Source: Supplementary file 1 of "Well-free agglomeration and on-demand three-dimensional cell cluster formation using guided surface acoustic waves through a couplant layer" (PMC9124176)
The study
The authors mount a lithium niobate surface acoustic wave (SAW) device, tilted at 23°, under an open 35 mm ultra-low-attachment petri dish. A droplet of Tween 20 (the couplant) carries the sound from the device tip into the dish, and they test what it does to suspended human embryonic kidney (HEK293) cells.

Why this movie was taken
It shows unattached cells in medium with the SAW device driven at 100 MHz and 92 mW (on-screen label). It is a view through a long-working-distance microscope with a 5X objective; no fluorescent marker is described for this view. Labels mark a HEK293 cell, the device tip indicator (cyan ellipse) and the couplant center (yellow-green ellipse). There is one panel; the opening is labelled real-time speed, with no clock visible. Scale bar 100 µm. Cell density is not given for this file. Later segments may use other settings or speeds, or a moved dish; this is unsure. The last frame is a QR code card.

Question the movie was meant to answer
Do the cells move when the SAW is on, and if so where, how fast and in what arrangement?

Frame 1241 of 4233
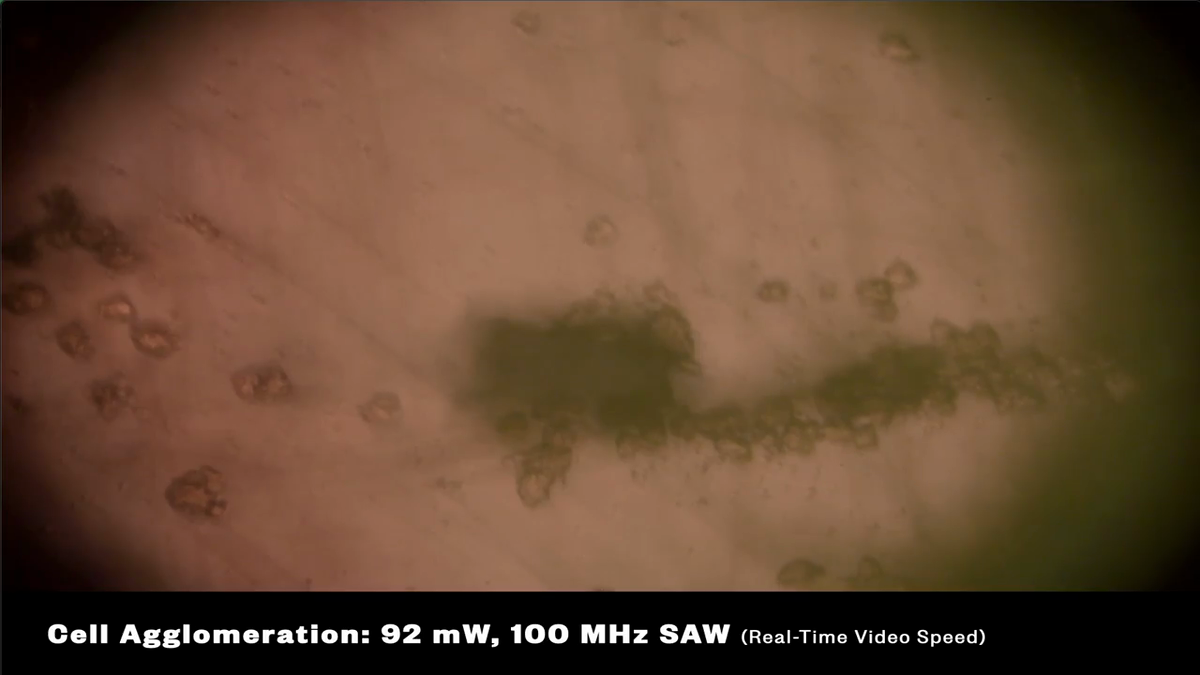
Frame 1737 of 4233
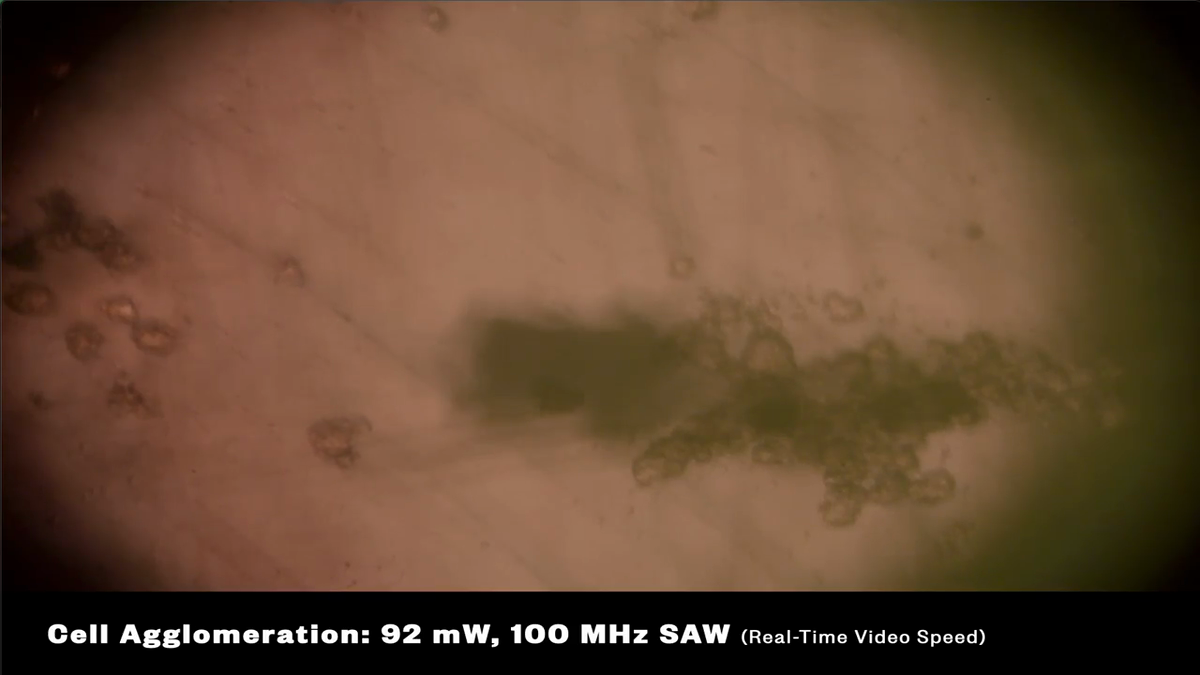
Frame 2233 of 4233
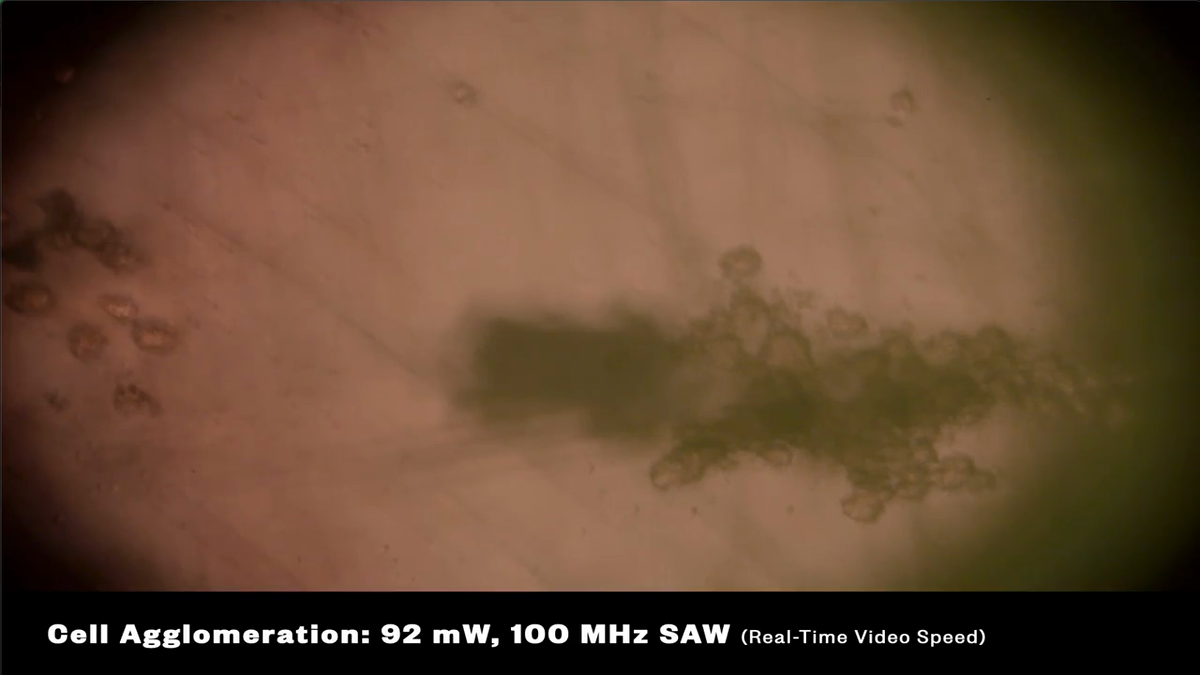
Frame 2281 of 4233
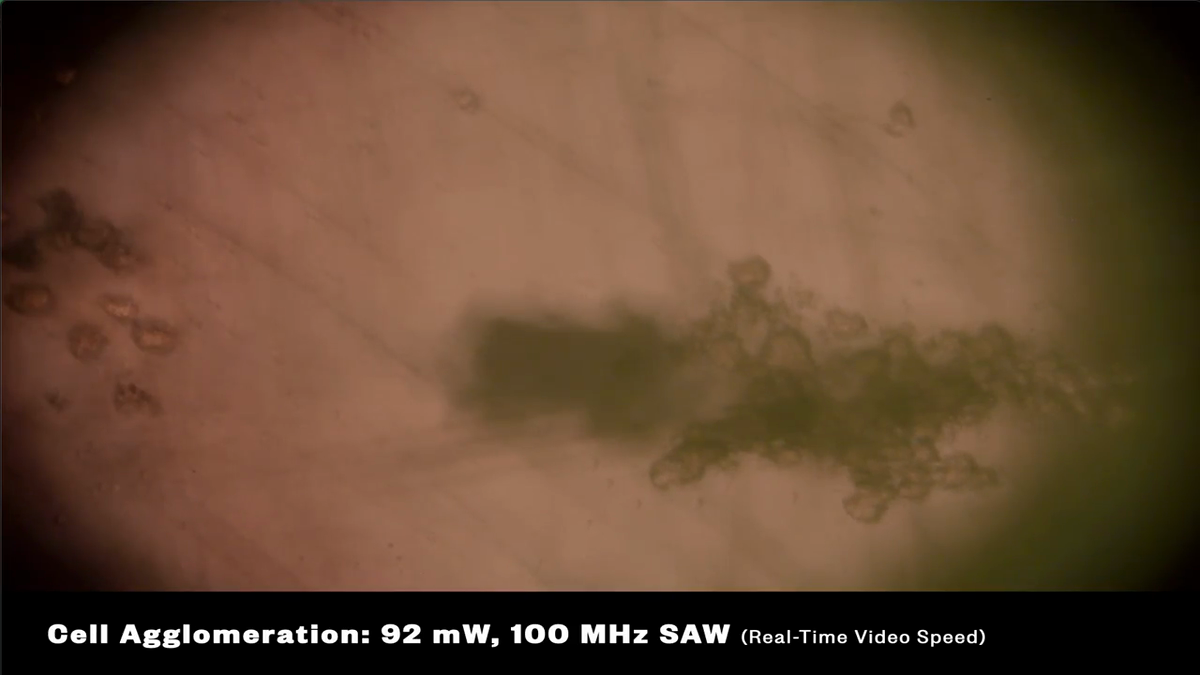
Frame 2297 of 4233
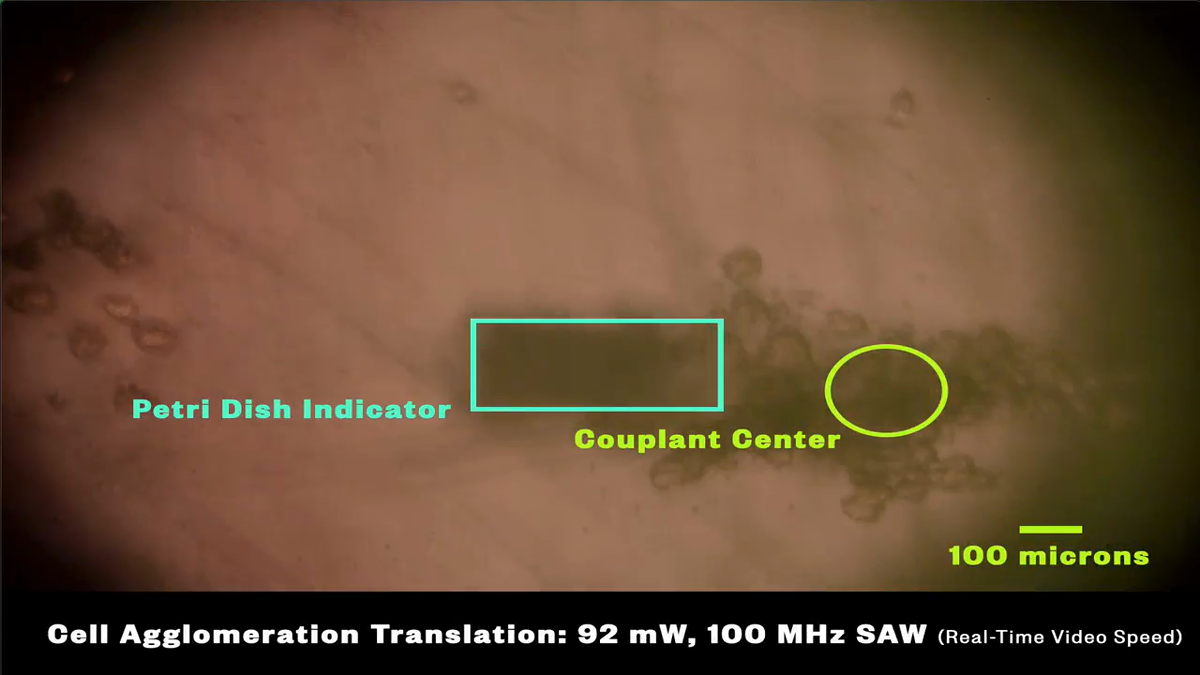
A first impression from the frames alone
The dark patch may be a track written on the dish by a nearly stationary tip, and so a record of where the sound source has been. Seen: the patch is faint at 249, dark by 361, and roughly doubles in length toward the couplant between 1034 and 1146 while the far-left cells stay put. While the dish moves (2493-2718) the patch's far end shifts with the dish, but its couplant-side end stays near its old place in the field, so the patch lengthens. Once cells leave (3615-3785), the bare mark is a bar with a step and a lobe. The lobe ends close to where the patch's couplant-side end lay before the dish moved. The step roughly mirrors the dish's path (mostly sideways, then across, then sideways). Inference: the tip leaves a lasting change on the plastic or a couplant deposit, first as it slides and later as the dish slides over it. This would reconcile the two labels (tip indicator, dish indicator), and would mean the source moved before the aggregate shifted away from it at 1259-1371. If heating writes the mark, nearby cells could be exposed to warm medium or altered plastic.

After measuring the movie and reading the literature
Sound device's tip may leave dish mark
In one dish, a dark mark used as a landmark grew and stayed on the dish as dish and sound device shifted against each other, so it may be a trail left by the device's tip; nothing in the movie shows that sound or heat made it.

First, what is missing. All of this comes from one dish: growth of the mark is seen directly in one of one episode with the dish still, and inferred in one of one dish move. The second movie shows the same run. No cell-free run, underside view or temperature reading exists. The test that would date the lobe is undecided: its place was bright at 249-400 but already mostly dark before the dish moved, with cells lying over it.

In this experiment flow made by a sound source under a dish gathers loose HEK293 cells. A dark patch marks the source at first and later serves as a landmark on the dish.

What is seen is firm. Between frames 1041 and 1105 the patch's right end runs from 525 to 681 px while its left end stays in place and the dish scratches move no more than about 2 px. Covered places stay dark to frame 2281, although the early patch shifts its outline back and forth at 1017-1041. When the dish moves about 222 px left and 91 px up, the old mark goes with it, 97% inside the final mark, while the end nearest the couplant stays near its old place in the field.

The best account is a trail left as tip and dish slide against each other. Drawing during the dish move fits the final shape better (0.73) than no drawing (0.39), and mirrored or y-then-x paths fit worse (0.53, 0.52), but a straight drag fits as well (0.74), and a bump expected from a brief jolt is absent. So the step is not shown to copy the path. A spreading couplant or air pocket remains a real rival, and the tip is never seen apart from the mark.

The heating idea does poorly, but is untested. Cell motion falls from about 4 px to 0-1.4 px per 24 frames as the mark first lengthens, and then recovers. I infer repositioning with weak or no streaming; the drive is not shown. Cells were also slow at other times without growth. Fig. 3a shows a dark chevron before any sound, in another dish. The bar is very slightly darker in the 350 mW segment, but labels change there too. The darkening at 337 follows a frozen opening and tells nothing.

The paper calls the mark a reference attached to the dish and shows its final shape in Fig. 5; the passages read do not mention growth. Use for others: only the far left end of this landmark is safe as a reference. The idea that the source moved before the aggregate did, at about 1313-1369, fits the order of events but is not proven as cause.

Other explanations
1) Couplant or air pocket pinned under the dish and spreading, without a sliding tip (about 0.2). For: blurred, out of the cell plane; irregular halos at three coupling sites in Fig. 8b. Against: parallel-sided bar, stepwise front, fixed left end. Not tested. 2) Heat- or sound-altered plastic (about 0.1). For: lasting; SAW can heat a polymer fast (PDMS); bar slightly darker, 61.7 to about 59.5, at the 350 mW segment, though overlay lines vanish too. Against: growth coincides with the slowest cell motion; dark chevron before SAW in Fig. 3a. Temperature untested. 3) Mark placed on purpose (about 0.1). For: paper says reference mark attached to the dish. Against: it grows on camera and is first labelled device tip indicator. 4) Shadow of an opaque tip for the whole mark (about 0.05). Against: the far end travels with the dish. It may make up the leading end or early chevron. 5) Cells piled there: rejected, bar stays after they leave.

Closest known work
Nearest: PMC9124176 (source, opened in part): same mark, used as dish reference or coupling point; its growth is not discussed in the passages read. PMC4490350 (opened at passages): SAW heats PDMS above 2,000 K/s; similar heating risk, but another polymer and no drawn mark. PMC12300284 (opened at passages): couplants between SAW device and superstrate, including displacement and evaporation; no drawn trail in those passages. PMC9169999 (listing only): couplants and air gaps. What is left as new: only the measured growth of this mark in one dish, a technical point.

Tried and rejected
Whole-window shifts followed cells, not the dish; replaced by scratch windows. First mask leaked into the dark surround and its sweep scores, in which a mirrored path came out best (0.57), were discarded as invalid. A brush cut from the old mark gave straight 0.75, x-then-y 0.70, measured 0.67 (0.69 without jolt), reversed 0.64, y-then-x 0.61, mirrored 0.56; so path order is not claimed. Darkening at 337 as SAW switch-on: rejected, frozen opening then a jump. Later whole-field jumps (1033, 1185, 2641, 2665) mean that cuts or knocks cannot be excluded. Scale bar length was not measured (a check returned none), so sizes stay in pixels. The cell-motion measure finds motion where it is plain (15 px per 24 frames at 449).

